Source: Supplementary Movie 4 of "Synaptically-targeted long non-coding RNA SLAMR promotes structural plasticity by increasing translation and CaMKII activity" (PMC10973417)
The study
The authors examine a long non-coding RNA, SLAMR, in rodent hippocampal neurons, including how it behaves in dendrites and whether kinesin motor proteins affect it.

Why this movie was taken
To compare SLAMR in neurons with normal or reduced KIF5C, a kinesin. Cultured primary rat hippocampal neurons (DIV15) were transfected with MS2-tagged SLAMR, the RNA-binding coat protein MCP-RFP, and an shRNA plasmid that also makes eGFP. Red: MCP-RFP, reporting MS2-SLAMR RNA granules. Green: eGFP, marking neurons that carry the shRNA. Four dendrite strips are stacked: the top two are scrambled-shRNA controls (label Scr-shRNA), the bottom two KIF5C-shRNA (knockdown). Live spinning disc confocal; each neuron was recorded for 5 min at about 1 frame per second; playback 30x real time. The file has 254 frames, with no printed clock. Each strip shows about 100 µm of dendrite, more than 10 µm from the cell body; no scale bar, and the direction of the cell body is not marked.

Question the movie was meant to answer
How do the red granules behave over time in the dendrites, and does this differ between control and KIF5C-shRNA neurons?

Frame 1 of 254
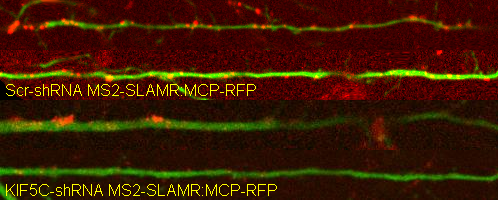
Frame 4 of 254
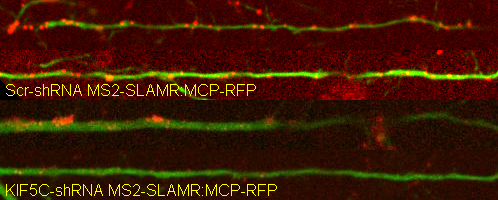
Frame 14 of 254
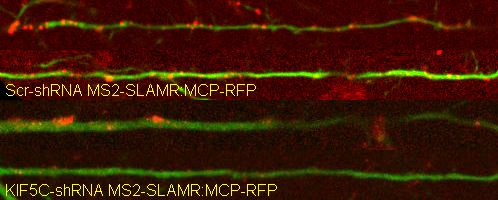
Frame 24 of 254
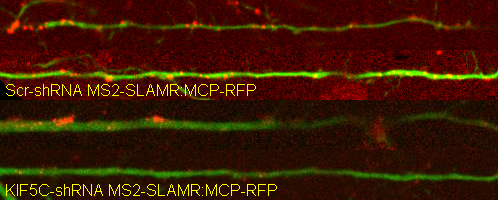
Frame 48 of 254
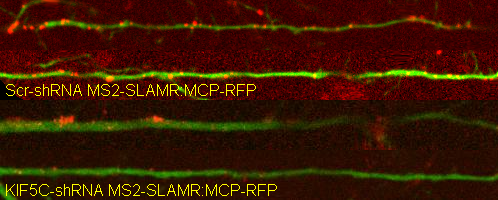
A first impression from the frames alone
Long runs repeatedly end at sites already holding SLAMR. The tracked runs end beside existing granules several times: at the row near frame 53 and again at frame 118, at the large edge granule near frame 55, and at a bright stationary granule near frame 246. A bright granule also first becomes distinct beside the edge granule near frame 176. Inference: some sites may capture and release granules, acting as shared docking hubs. This is biased by detection, because a moving spot is easiest to lose near a bright one, and granules are dense enough for chance arrivals.

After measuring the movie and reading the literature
Granules seldom seen captured beside parked granules
In two control dendrites, 18 of 29 tracked RNA-granule runs ended within 1 µm of a parked granule, but the 15 runs whose end site clearly brightened were no closer than chance (5 of 15, about 6 expected), so most of the apparent docking probably reflects losing a moving spot beside a brighter one.

The claim is that long SLAMR runs repeatedly end at sites already holding SLAMR, so some sites may be shared docking hubs. Two needed tests are missing: no site marker exists in this movie, and I did not inject artificial runners to measure how often tracks are lost. The cause below is therefore inferred.

I rebuilt kymographs of the two control dendrites and digitised 29 runs by hand, all above a time-shifted null. At the edge granule the claim holds: a 35 µm run passes eight parked granules, stops about 0.8 µm beside the large one at frame 57, and stays as a separate spot for some 50 frames. The row at frame 53 also brightens, though a streak soon leaves. At frame 118 the site gains 122 units against 1385 carried; a short stay until frame 141 is possible. At frame 246 the cluster gains nothing and a spot appears on its far side. The granule said to appear beside the edge granule near frame 176 actually leaves a spot 6 µm away.

Across runs, 18 of 29 ends lie within 1 µm of a parked granule against 12.9 expected on the same paths (p=0.02; 0.009-0.045 at other thresholds), but not against whole-strip randomisation (p=0.07-0.16). The same runs passed 53 parked granules.

Runs whose end site brightened stopped at chance distance (5 of 15; expected 6.1). Those whose end site did not brighten carry the excess (13 of 14; expected 6.9). That split is partly circular, since noise is higher beside bright granules. Retained brightness averaged 0.27±0.08 near parked granules (16 runs) against 0.97±0.20 elsewhere (only four runs). Against my reading, 5 of the 16 kept more than half, single-run errors are large, and low retention could also mean a very short stop. A runner adds 4-12 grey levels over parked granules but 36-48 in clear dendrite. I infer mainly loss or unseen passage, plus a few ordinary stops.

Movie 3 shows a weak excess near parked granules (p=0.03 at best, otherwise above 0.05) and PSD95 (p=0.07), open to the same bias. The paper already reports docking, undocking and turning at occupied spines; its Supplementary Fig. S3 shows these dendrites without testing stop sites. I did not open Fig. 3 or Fig. 8. Rgs4 mRNA is known to dock and undock near synapses. Hubs are not excluded in these two dendrites, but are not shown.

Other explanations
A. Ordinary docking and release at postsynaptic sites that already hold granules, about 24%. FOR: edge-granule stop; brightness loss at departures (x=448, frame 222; x=33, frame 102); weak PSD95 excess in Movie 3; the paper's docking and undocking classes. AGAINST: brightened ends at chance distance; PSD95 excess not significant (p=0.07-0.2); no marker in this movie.
B. A parked granule itself attracts or blocks a moving one, about 7%. FOR: x=33 to 24 at frame 105 ends at an occupied spot with a clear step (z 5.7); edge stop; reversal at x=381 (frames 155-160). AGAINST: 53 passes; low mean retention.
C. Drift, focus or splicing, about 4%. AGAINST: tracks move past neighbours that stay in place; no repeated frames; the gain jump at frame 227 (second strip) is at no cited event.

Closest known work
Nearest: PMC10973417 (source, opened): docking, undocking and reversal at PSD95 spines, including occupied ones. Left as new here: only a chance and retention test, with a mainly negative result.
PMC6639396 (opened): Rgs4 MS2 mRNA in rat hippocampal dendrites docks and undocks near PSD-95, sushi-belt patrol; same behaviour, different RNA; no test of pre-occupied sites in the passages read.
PMC10914971 (opened): BDNF mRNA granules stop under spines after chemical LTP; stimulation-dependent.
PMC5783941 and PMC10946522 (opened): run-and-rest motion of beta-actin and Arc mRNPs as an aging Lévy walk.
PMC9804286 (opened): beta-actin mRNA docks at actin patches, marker-defined, but in axons.
PMC10256740 (search abstract only): MBNL motile and anchored granules.

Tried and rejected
Stop distances at three thresholds and two nulls: significant on same-path nulls at 5 px, not on whole-strip nulls. Whole-row brightness at frame 118: no step at arrival, a loss after frame 141. PSD95 overlay in Movie 3: weak, not significant. KIF5C strips as negative control: too few runs. Reuse of vacated sites (x=181, x=218): seen by eye, too few to test. Not run: injected artificial runners, retention in Movie 3, blinded re-tracking.

